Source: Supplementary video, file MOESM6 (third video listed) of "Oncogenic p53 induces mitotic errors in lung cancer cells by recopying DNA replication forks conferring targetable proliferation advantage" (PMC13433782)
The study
The authors study how mutant forms of the tumour suppressor p53 affect DNA replication and cell division in human lung cancer cells, comparing cells that keep their mutant p53, cells depleted of it by shRNA, and lines with wild-type p53.

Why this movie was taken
It shows the mock-depleted control (label "H1975 shCT"), H1975 cells that keep their own mutant p53 (R273H). No drug treatment is given in the caption. Cells stably express GFP-tagged histone H2B (green), which marks chromatin. Left panel: green fluorescence alone. Right panel: the same field with green over a grey image that appears to be transmitted light (not stated). Live spinning-disc confocal imaging. The figure legend gives 5 min per image, while the methods give 3 min with a 40x lens for 24 h, so the interval is uncertain. No clock or scale bar is visible in the frames supplied.

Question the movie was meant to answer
How does the chromatin of these cells look and behave as they enter, pass through and leave mitosis?

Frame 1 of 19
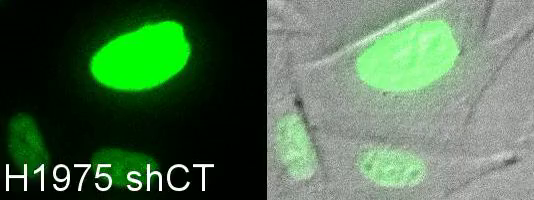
These are H1975 lung cancer cells whose DNA is wrapped around histone octamers that include GFP-tagged H2B, so the signal reports where chromatin is and how tightly it is packed. In a normal division, condensin compacts the replicated chromosomes, the nuclear envelope breaks down, and spindle microtubules capture the kinetochores and align the chromosomes. Once every kinetochore is attached, the checkpoint releases the APC/C, cohesin is cut and the sisters part. DNA left under-replicated or entangled from S phase can show up here as lagging chromatin, bridges or micronuclei. Because these control cells keep p53 R273H, they set the baseline against which depleted cells can be judged.

All three nuclei are still in interphase or, at the latest, on the verge of prophase: each has a smooth, closed outline, and the cells around them look flat and spread rather than rounded. The two dimmer nuclei show dark gaps that are probably nucleoli, which disassemble as mitosis begins. The large nucleus, with a slight shoulder at one end, may be in G2 or carry extra chromosomes, but its far stronger signal probably reflects mostly higher H2B-GFP expression. That signal is saturated, so early condensation inside it could be hidden.

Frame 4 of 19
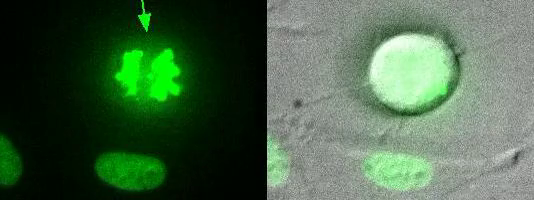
The bright cell has entered mitosis, so its large nucleus was probably in late G2. Its chromatin still filled one smooth-edged nucleus, with nucleolus-like relief inside, while the cell body narrowed around it. By the next image the cell is round and the H2B signal is packed into two lobed masses. Mitotic rounding usually combines loss of adhesion, cortical actomyosin tension and osmotic swelling, giving the spindle room.

The two roughly parallel masses are most likely prometaphase chromosomes gathered around a forming spindle, which would occupy the gap. Early in human prometaphase, chromosomes commonly form a rosette and then a ring around the spindle while their kinetochores slide along the sides of microtubules (PMC5832872); an optical section through such a ring would show two masses. Their ragged outer edges look like chromosome arms. Early anaphase would also give two masses, but it would require alignment and cohesin cleavage to fit between an intact nucleus and this image. The authors' arrow points at the gap, where I see a small knob and haze but no clear bridge; saturation and out-of-focus light limit that reading.

Chromosome condensation and nuclear envelope breakdown fell between two images, so the timing of entry cannot be read here. The lower neighbour keeps its interphase nucleus.

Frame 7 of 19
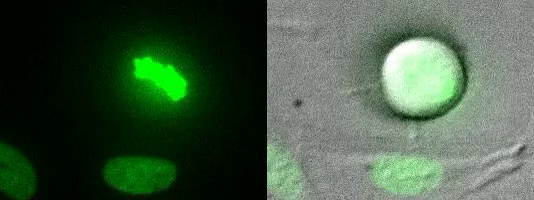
The dividing cell has gathered its chromosomes into a single metaphase plate, which supports reading the two earlier masses as prometaphase chromosomes, because separated sister sets do not rejoin. The plate formed roughly across the earlier gap, as expected if the spindle lay along that gap, with microtubule motors and kinetochore attachments drawing the chromosomes to its equator.

Alignment took no more than one image interval, and then the plate held together over three images while tilting by about 20 degrees. Spindle rotation by cortical dynein pulling on astral microtubules would explain that. The cell stays round without a furrow, and thin threads at its edge are probably retraction fibres. Cohesin presumably still holds the sisters together. I see no stray chromosomes, though saturation could hide small misalignments in the slightly bent plate. Both neighbours remain in interphase.

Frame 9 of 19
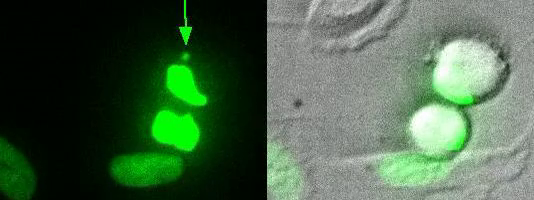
The cell has passed the spindle checkpoint and divided: its sister chromosomes now lie in two daughter cells that are round and pinched apart, so this is probably telophase. The broad block of chromatin just before this was either early anaphase, with parting sisters merged by saturation, or the plate turned toward us. The daughters lie roughly along the axis perpendicular to the earlier plate, as expected when the spindle sets the division plane. The upper daughter's rough edge suggests blebbing, common as the cortex contracts and relaxes during cytokinesis.

Segregation may not have been perfect. The arrow marks a small H2B-positive body inside the upper daughter, on the side away from its sister. It is probably a stray chromosome or acentric fragment that could become a micronucleus, and it may have been hidden when I saw none at metaphase. No bridge is visible between the sets, although the upper one has a tail near the cleavage site. Their differing shapes could reflect viewing angle, so they do not establish unequal DNA content.

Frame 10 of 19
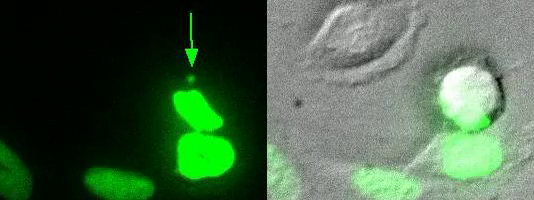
The two daughters are leaving mitosis at different speeds. The lower one has lost its round, refractile outline and appears to be flattening back onto the substrate, as integrin adhesions re-form and cortical tension falls once Cdk1 activity drops. Its chromatin has expanded into a broad, smoother nucleus, as expected when condensin-driven packing relaxes and import through a new envelope swells it. The small dark spot inside could be an early nucleolus. The upper daughter stays round, with compact, elongated chromatin.

The H2B-positive body remains apart from the upper daughter's main chromatin, inside that cell, which strengthens the micronucleus reading, though its own envelope cannot be seen. The main sets now appear to touch at one point. Because a clear gap separated them before, nuclei brought together and blurred by saturation are likelier than a bridge, but a previously undetected thin thread remains possible. The interphase neighbour has moved away from the pair.

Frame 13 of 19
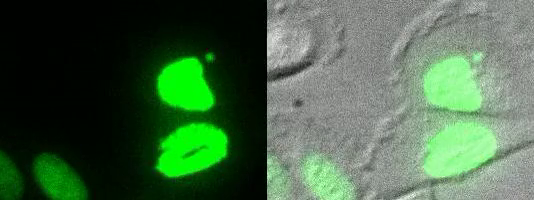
The upper daughter has now caught up and left mitosis. It first put out a ruffled margin, then spread into a flat cell as its compact, bent chromatin widened into a broad nucleus. Rac-driven actin and new adhesions probably power this spreading. A boundary now lies between the daughters, and their main nuclei have separated without a visible thread. That makes close contact a sufficient explanation for their earlier touching, but the bright haze still filling the narrow gap would hide a thin bridge.

The H2B-positive body persists beside the upper nucleus through decondensation, with a clear gap between them, so it is probably a micronucleus, showing that p53 R273H does not guarantee clean segregation. The lower nucleus briefly carried a projection, now reduced to a ragged notch, perhaps a lobe being absorbed as the envelope settles. The dark slit inside it has lengthened and could be a nucleolus or an envelope fold.

Spreading this quick, and a neighbour moving over half a nuclear length between two images, suggest real intervals longer than 3–5 minutes.

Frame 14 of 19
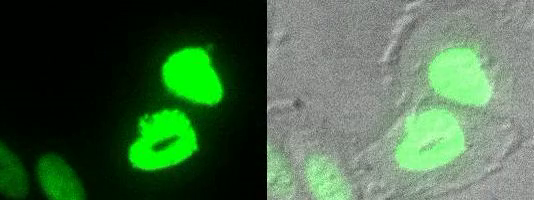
Both daughters are now in early G1 and still remodelling their nuclei as they spread and move. The lower nucleus has shifted relative to its sister and become broader, at almost unchanged length, with a ragged lobe and a small dark pocket at its edge. This weakens my idea that its projection was being absorbed: the envelope probably remains lobed, perhaps because lamina assembly is incomplete or the cytoskeleton is pulling on it.

The slit has widened while keeping its orientation. A nucleolus rebuilding as rRNA transcription resumes would fit, but so would a cytoplasm-filled fold or a hole left by unevenly merged chromosomes; H2B cannot separate these.

The upper nucleus stays smoother. Its H2B-positive body is now only a faint spot close to the nuclear edge, probably because it has left the focal plane or lies against the main nucleus; reincorporation or loss is not shown. The daughters' nuclei remain separate, with no visible bridge.

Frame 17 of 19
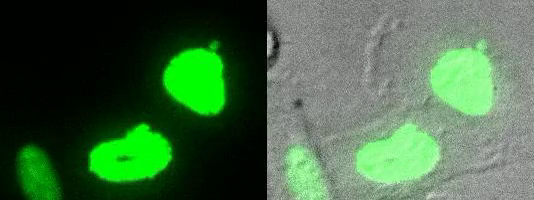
The daughters are moving apart as independent early G1 cells. The lower nucleus has travelled away from its sister while turning by about 20 degrees and lengthening, probably as cell migration and cytoskeletal forces act on a still-soft envelope. No H2B-positive thread can be seen as the gap widens and its haze thins, which counts modestly against a thick bridge; a thin or out-of-focus one could still be missed.

The lower nucleus is partly smoothing out. Its ragged lobe and dark pocket have filled in, leaving a small knob still joined to the main chromatin. The slit has turned with the nucleus and shrunk, so it belongs to the nucleus itself. Shrinkage favours a closing fold or hole over a growing nucleolus, though a focus shift or saturated signal could also hide part of it.

The upper nucleus's H2B-positive body is distinct again, so its earlier fading was probably a focus or position effect, not loss. It remains very close to the nucleus, so a micronucleus still seems likeliest, but a nuclear bud on a thin stalk cannot be excluded.

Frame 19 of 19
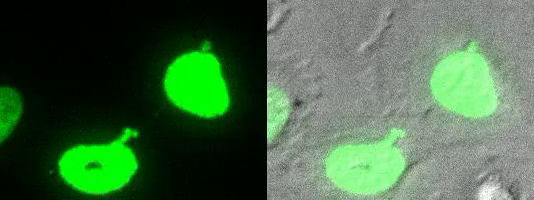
A thin chromatin bridge now seems possible between the daughters. As the lower nucleus moves away, its knob lengthens into a forked stalk pointing toward the sister, while a very faint H2B-positive streak, then specks, appear in the gap near the upper nucleus. Unresolved or entangled sister DNA could pull a nucleus out this way: in other human cells, nuclei joined by chromatin bridges are under tension that depends on their links to actin, and they deform along the bridge (PMC12528419). The trace is close to background and not continuous, so a nuclear bud deformed by the cytoskeleton remains an alternative; breakage is not shown.

The upper nucleus's small body now appears to touch the nucleus through a short neck. Because a clear gap separated them while the nucleus was re-forming, a micronucleus lying against or overlapping the nucleus is likelier than a bud, though a thin attachment cannot be ruled out in one optical plane. A tiny speck travelling beside the lower nucleus may be a chromatin fragment.

The lower nucleus's slit has reopened, weakening the closing-fold idea. Both daughters remain spread in interphase: these p53 R273H control cells completed division, but their nuclei keep irregularities suggesting imperfect segregation.

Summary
H1975 cells keeping p53 R273H completed one division here, with H2B-GFP reporting chromatin packing. The bright nucleus was intact at frames 1–3. By frame 4 the cell had rounded and its condensed chromosomes lay in two masses, best read as prometaphase chromosomes around a forming spindle. By frame 5 they formed a compact plate that held and tilted through frame 7, and by frame 9 the sister sets occupied two daughters, so checkpoint release and cohesin cleavage can be inferred. The lower daughter flattened and decondensed its chromatin by frame 10; the upper followed by frames 12–13. Both then spread and moved apart as early G1 cells, with a probable micronucleus beside the upper nucleus and a stalk and internal gap in the lower.

The sequence spans 18 intervals, nominally 54 minutes at 3 minutes each or 90 at 5. Fast spreading and large neighbour movements suggest longer real gaps, so phase durations cannot be measured. A wider-field companion movie labelled H1975 shCT + DMSO contains these same images as 19 consecutive frames of its 68. If its 68 images span the stated 24 hours, each gap would be about 20 minutes, but that is a guess. The interphase neighbours did not divide within these frames.

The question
The movie answers this partly. Chromatin passes from a smooth interphase nucleus (frames 1–3) through condensation (frame 4) to a coherent plate (frames 5–7), then two separated sets (frame 9) that decondense into two nuclei (frames 10–13). Entry and anaphase are poorly sampled. The exit is not flawless: a small H2B-positive body accompanies the upper daughter (frames 9–19), and the lower nucleus ends with a forked stalk (frame 19). Any bridge is near background and unproven, and haze between the bright nuclei would have hidden a thin one earlier. In the companion movie a second shCT cell shows several chromatin strands between its sister sets in a single anaphase image, none of them visible in the next, so such bridges do occur in these control cells and are easily missed at this sampling. One division gives no error rate, and without the depleted cells it cannot show what mutant p53 contributes.

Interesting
1. The upper daughter's small body lies on the side away from its sister, free at frames 9–13 and touching the nucleus by frame 19. The companion movie follows it longer and shows it free of the nucleus again, so I favour a micronucleus over a bud. In HeLa cells under replication stress, micronuclei can arise from a chromatid left near a spindle pole as well as from lagging chromatids or bridges (PMC2851613); its origin here is unseen. Z-stacks with lamin B1, centromere and γH2AX staining would distinguish whole chromosomes from damaged fragments.

2. The lower nucleus has a gap that turned with it, shrank and reopened (frames 14–19), while its stalk points toward its sister. The gap could be a nucleolus, fold or true hole; doughnut-shaped nuclei with a cytosol-filled void are a proposed marker of chromosomal instability (PMC10822581). The stalk could be bridge-derived or pulled by the cytoskeleton. My confidence in any one cause is low. Fibrillarin, lamin and BAF imaging could test the gap, and PICH staining in anaphase could reveal ultrafine bridges.

3. The daughters flattened and decondensed at different times (frame 10). The asynchrony is clear, but its cause is not: adhesion or chromosome content might differ. A Cdk1 activity sensor, adhesion markers and many tracked sister pairs could test this.

